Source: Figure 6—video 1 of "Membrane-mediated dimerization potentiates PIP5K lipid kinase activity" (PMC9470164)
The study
The authors rebuild lipid kinase and phosphatase reactions from purified proteins on flat, glass-supported lipid bilayers (no cells). They ask how membrane binding and the oligomeric state of PIP5K relate to its activity. PIP5K converts PI(4)P into PI(4,5)P2; the opposing 5-phosphatase, DrrA-OCRL, converts it back.

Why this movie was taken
It follows wild-type human kinase, mNG-PIP5KB (50 nM, mNeonGreen tag), competing with 20 nM DrrA-OCRL. Cy3-PLCδ (20 nM) is a sensor that binds PI(4,5)P2. The starting membrane is 96% DOPC, 2% PI(4)P, 2% PI(4,5)P2. TIRF microscopy shows fluorescence at the membrane; brighter means more bound protein. Two greyscale panels show the same field side by side. They are unlabelled: left is probably mNG-PIP5KB and right probably Cy3-PLCδ, but this is inferred. The clock is in seconds, from 0 to 490 s. Scale bar 10 µm. A companion movie shows a kinase mutant.

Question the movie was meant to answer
How do the amount and distribution of kinase on the membrane change over time, and how do they compare with the PI(4,5)P2 sensor?

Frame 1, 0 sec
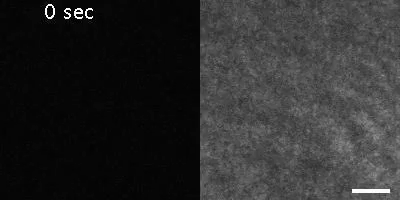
The system is a fluid lipid bilayer on glass on which two purified enzymes compete over one phosphate. PIP5K adds it to PI(4)P to make PI(4,5)P2, and DrrA-OCRL removes it. Each enzyme can reinforce itself. From other work, PIP5K binds its own product, so making PI(4,5)P2 recruits more kinase. The DrrA part of the engineered phosphatase binds PI(4)P, the product of its OCRL part. Such opposed feedbacks can amplify small local imbalances and split a uniform membrane into kinase-rich and phosphatase-rich domains, or let one enzyme take over everywhere. The experiment asks how wild-type kinase loads onto the membrane during this contest, and whether its distribution matches PI(4,5)P2, read out by the PLCδ sensor.

At time zero the membrane already carries PI(4,5)P2 but almost no detectable kinase. The presumed sensor panel shows moderate binding across the whole field, as expected for a bilayer made with 2% PI(4,5)P2, while the presumed kinase panel is nearly black. This fits the inferred panel identities. The kinase has probably only just been added, or is still too sparse to see at this contrast. The sensor's faint mottling has no sharp borders, and may be uneven illumination, so there is no evidence yet of lipid domains.

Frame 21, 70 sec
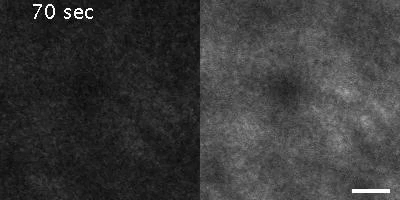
The two enzymes have begun to pull the membrane apart: kinase loads broadly while the phosphatase probably gains its first local footholds. mNG-PIP5KB becomes detectable from about 20-30 s and then rises gradually across the field. Over the first 40 s the PLCδ signal barely changes, so this loading does not simply mirror a rise in PI(4,5)P2. It may reflect protein arriving from solution and slow or cooperative binding to lipid already present.

Near the field centre, the membrane starts losing sensor at about 50-60 s, and by 70 s has a distinct PI(4,5)P2-poor patch several micrometres wide. Kinase there stops rising at about the same time, and is roughly a third lower than in the nearby membrane that kept loading. A bilayer defect is less likely, since sensor bound there normally at first. Local DrrA-OCRL feedback would explain it, though the phosphatase is unlabelled. Fainter sensor losses are also starting at separate places toward the edges of the field, most clearly at the lower right, so the phosphatase is probably not gaining from a single site. The central patch's edges are diffuse, as expected when lipids diffuse while being converted. Elsewhere the sensor has become patchier and slightly brighter, perhaps early kinase-favoured regions.

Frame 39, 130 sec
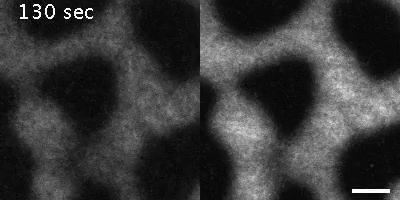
The competing enzymes have split the membrane into two lipid states. The central patch is almost sensor-free by 80 s, and the other weak spots seen at 70 s deepen separately into PI(4,5)P2-poor domains by 80-90 s. These domains cover about a tenth of the field at 80 s, two fifths by 100 s and half by 130 s, so their spread slows, leaving a connected PI(4,5)P2-rich network. The likely driver is DrrA-OCRL making PI(4)P that recruits more phosphatase, though that enzyme is unseen.

In the network, PLCδ brightens by about 40% and mNG-PIP5KB more than doubles between 70 and 130 s, so kinase is winning there while losing elsewhere, as positive feedback would predict. Its pattern now matches the sensor's. Kinase depletion in the young central domain looked weaker than sensor loss, but the kinase signal was then too low to establish a lag.

Central borders advance at about 0.2 µm/s at first and 0.1 µm/s or less after about 90 s, yet stay fairly sharp; lipid diffusion alone would blur them, so continuing conversion probably maintains them. The early sensor-bright regions mostly survive, supporting their kinase-favoured identity. Both signals are weaker in the narrow bridge below the central domain, where phosphatase pressure probably comes from both sides.

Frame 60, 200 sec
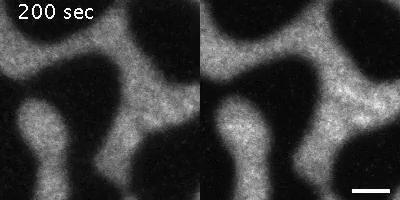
The phosphatase-favoured state wins the narrow bridges and trims the rest, while kinase keeps building up in the PI(4,5)P2-rich membrane that remains. The weak bridge below the central domain loses sensor and kinase by about 150 s. A second bridge, at the domain's left corner, thins and fades by about 180-190 s. The PI(4,5)P2-poor domains merge through both gaps, so the layout of the two lipid states was not fixed at 130 s. Narrow strips probably fail because phosphatase and PI(4)P invade from both sides faster than kinase can restore PI(4,5)P2. The left-hand strip is left with a rounded end. Borders of the broad arms also retreat, typically by about 1-1.5 µm, mostly before 160 s and much more slowly afterward. The phosphatase therefore still has the edge along much of the border at first, and the fronts then come close to balance.

mNG-PIP5KB rises by about 60% within the surviving domains, while PLCδ rises by less than 10%. Local PI(4,5)P2 may be near its ceiling, with kinase still binding slowly or cooperatively, perhaps through oligomerization. Sensor saturation or bleaching could also flatten PLCδ.

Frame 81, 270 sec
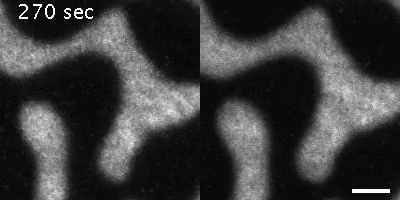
The membrane is now mostly trimming its weakest links, with phosphatase-favoured membrane cutting through two more necks. The lower tip of the right-hand PI(4,5)P2-rich domain loses its thin tail by about 220-230 s. The upper junction's connection beyond the field closes more slowly, separating by about 250-270 s. Both ends then round off, while straight stretches of border barely shift and the hollow along the upper side of the right-hand arm fills outward by about 0.5 µm. This supports curvature-sensitive fronts: a protruding tip is surrounded by PI(4)P-rich membrane, so kinase there probably loses PI(4,5)P2 faster than it can replace it, whereas a hollow is flanked by kinase-held membrane. Physical line tension could also round the ends, but isn't needed.

mNG-PIP5KB still accumulates, by about a fifth, less than in the previous 70 s, so net loading is slowing. PLCδ is level or slightly dimmer. Kinase follows the sensor's map but has become slightly narrower: measured where each signal falls to half its own plateau, the left strip and the thin upper bridge are just under 1 µm narrower for kinase. That would fit kinase binding PI(4,5)P2 more cooperatively than PLCδ does, though nonlinear display contrast could contribute.

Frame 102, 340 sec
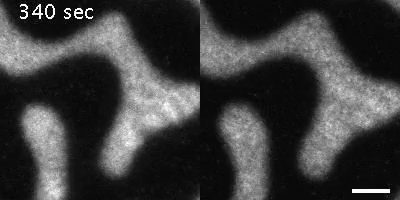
The competition has slowed to a near-standstill, with kinase and phosphatase each holding most of their own membrane. No further neck is cut between 270 and 340 s, and straight borders keep their place. Convex ends creep back: the lower right tip, the rounded end of the left strip and the upper corner each retreat by roughly 1 µm. Hollow borders move the other way by a few tenths of a micrometre, along both sides of the right-hand arm and on the thin upper bridge, so kinase is regaining a little membrane there. The tips move about tenfold slower than the early fronts, and the opposite movements fit curvature-sensitive borders.

A standstill need not mean that the enzymes have stopped. Because lipids diffuse, these borders probably persist through a continuing cycle of phosphorylation and dephosphorylation, although turnover is not visible here.

mNG-PIP5KB rises by a further 13% or so, so its loading is still slowing but has not stopped, while PLCδ dims a little. Bleaching could explain that dimming, as could kinase occupying PI(4,5)P2 that the sensor would otherwise bind. The kinase's stripes stay in place and are not shared with the sensor, suggesting uneven illumination rather than protein clusters.

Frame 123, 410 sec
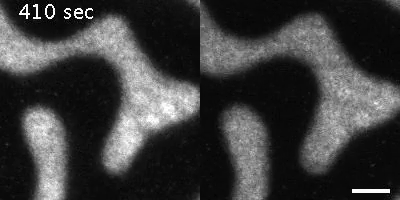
The two enzymes remain near stalemate, with slow exchange of membrane that follows border curvature. Between 340 and 410 s the lower right tip draws back by about 1 µm, while the left strip's rounded end and the upper corner retreat by less. The right-hand arm also narrows by about 1 µm where it leaves the field, straight borders barely move, and no domain splits.

The thin upper bridge is informative because it does not merely survive while wider, convex tips shrink: both of its hollow sides move outward, widening it by roughly half a micrometre where they are most hollow. Kinase therefore gains membrane where its border is concave and loses it where the border is convex. A concave border is flanked by more kinase-held membrane, so PI(4,5)P2 and kinase diffusing across it probably tip the local balance. At roughly 4-5 µm wide, the bridge is probably also broad enough for its middle to escape phosphatase; the bridges lost earlier may have been below that width.

mNG-PIP5KB gains about 8% more, whereas PLCδ keeps dimming slightly inside the domains. Because the dimming comes without a general retreat of borders, sensor bleaching or competition with bound kinase seems likelier than a phosphatase advance, though a modest, uniform PI(4,5)P2 loss cannot be excluded.

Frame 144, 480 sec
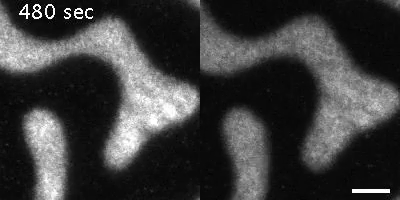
The stalemate persists, with the phosphatase-favoured state gaining at convex caps and kinase regaining a little membrane in the hollows. Between 410 and 480 s the lower right tip withdraws by about another 1 µm, and the left strip's rounded end and the upper corner by somewhat less. The right-hand arm also narrows by more than 1 µm and rounds where it leaves the field, so it probably ends just beyond view. The concave sides of the upper bridge and right-hand arm hold or move slightly outward, again pointing to border curvature as well as width. This looks like slow coarsening, and the pattern may be long-lived rather than a true steady state.

mNG-PIP5KB still rises by about 6% within these domains and remains near background outside them, so kinase and sensor still share one map. Their amounts have diverged, however: kinase keeps rising long after PLCδ levelled off, and PLCδ has dimmed by about 13% since 200 s. Membrane-bound kinase therefore isn't a simple linear readout of the sensor. Slow or cooperative binding could explain this, but bleaching or competition for PI(4,5)P2 could also lower PLCδ, and oligomerization isn't resolved here.

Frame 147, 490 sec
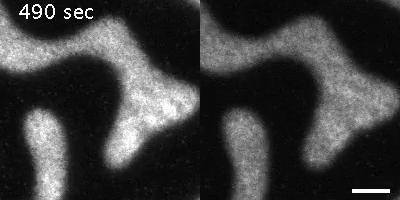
The two enzymes still hold each other in check: over these last 10 s no border moves measurably, no neck breaks, and neither mNG-PIP5KB nor PLCδ changes beyond frame-to-frame noise. At the recent tip retreat of about 1 µm per 70 s, only about 0.1 µm would be expected, so this stillness cannot show that the slow coarsening, or the slow kinase gain, has stopped.

The movie ends with kinase concentrated in PI(4,5)P2-rich domains and nearly absent from the membrane presumably held by DrrA-OCRL. The kinase and sensor share a map but not a time course: PLCδ bound from the start, whereas kinase loaded slowly and kept rising after PLCδ levelled off. This fits positive feedback through product binding. In other work PIP5KB binds PI(4,5)P2 cooperatively, and so does the dimerization-deficient mutant D51R, while wild type dimerizes once it is dense enough on the membrane [PMC11405805]; wild-type kinase alone cannot separate these effects here. The companion D51R movie used 1 µM kinase rather than 50 nM, so comparing the two does not isolate dimerization.

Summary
PIP5K makes PI(4,5)P2, while DrrA-OCRL converts it back to PI(4)P. From other work, each enzyme is recruited by its own product [PMC11405805, PMC8617498], so small local advantages can grow. At 0 s, PLCδ reports PI(4,5)P2 across the whole membrane, but kinase is barely detectable. Kinase loads broadly from about 20-30 s, before the sensor changes much. From about 60 s, PI(4,5)P2-poor domains arise at several separate sites and expand to about half the field by 130 s, presumably through unlabelled DrrA-OCRL. Kinase and PI(4,5)P2 then share a connected network between them. The phosphatase-favoured state cuts the network's narrow bridges by about 150 s and 180-190 s, trims the broad arms by 1-1.5 µm, and severs two more necks by about 220-270 s. Kinase keeps accumulating in the surviving domains at a slowing rate and is still rising slightly late in the movie. After 270 s, convex ends retreat slowly, straight borders barely move, and concave borders creep outward. Both lipid states persist to 490 s, probably through continuing lipid turnover, though turnover is not visible.

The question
The movie answers this clearly for kinase pattern and relative amount, but only partly for the comparison with PI(4,5)P2 levels. Membrane-bound kinase goes from nearly undetectable (0 s) to a dim, broad network (130 s), then to bright, sharply bounded domains (270-490 s), with near-background signal outside. From 130 s its map closely matches the sensor's, though later its strips are just under 1 µm narrower. The time courses differ: PLCδ starts moderate, brightens by about 130 s, levels off, then dims by about 13% from 200 s to the end, whereas kinase rises throughout. Panel identities are inferred, intensities are uncalibrated, and bleaching or competition could lower PLCδ. Wild-type kinase alone cannot show whether oligomerization matters, and the companion D51R movie used 20 times more kinase.

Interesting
1. Border curvature may set which state advances. Between 270 and 480 s convex ends lose 2-3.5 µm, while the concave sides of the upper bridge and right-hand arm gain roughly 0.5-1 µm and straight borders stay put. Confident of the pattern, fairly confident of a curvature effect, less so of its mechanism. In the D51R movie, kinase domains round up, shrink and disappear, the smallest first, which also fits. Test: pattern membranes into discs and strips of set widths, and measure border speed with labelled phosphatase.

2. Kinase binding may depend on more than PI(4,5)P2 density, since kinase rises by about 60% between 130 and 200 s while PLCδ rises by less than 10%, and kinase rises by a similar fraction again by 490 s while PLCδ dims. Slow or cooperative binding could explain it. Moderately confident of the divergence, but sensor saturation or bleaching remains possible. Test: measure kinase binding at fixed PI(4,5)P2 densities without phosphatase, using single-molecule dwell times and brightness, with bleaching controls.

3. Separate PI(4,5)P2-poor domains appear within about 30 s, suggesting that chance local phosphatase gains trigger the split. Confidence is low, because membrane defects or uneven lipid could seed them. Test: repeat on the same field after resetting the lipids, and see whether the domains start at the same places.

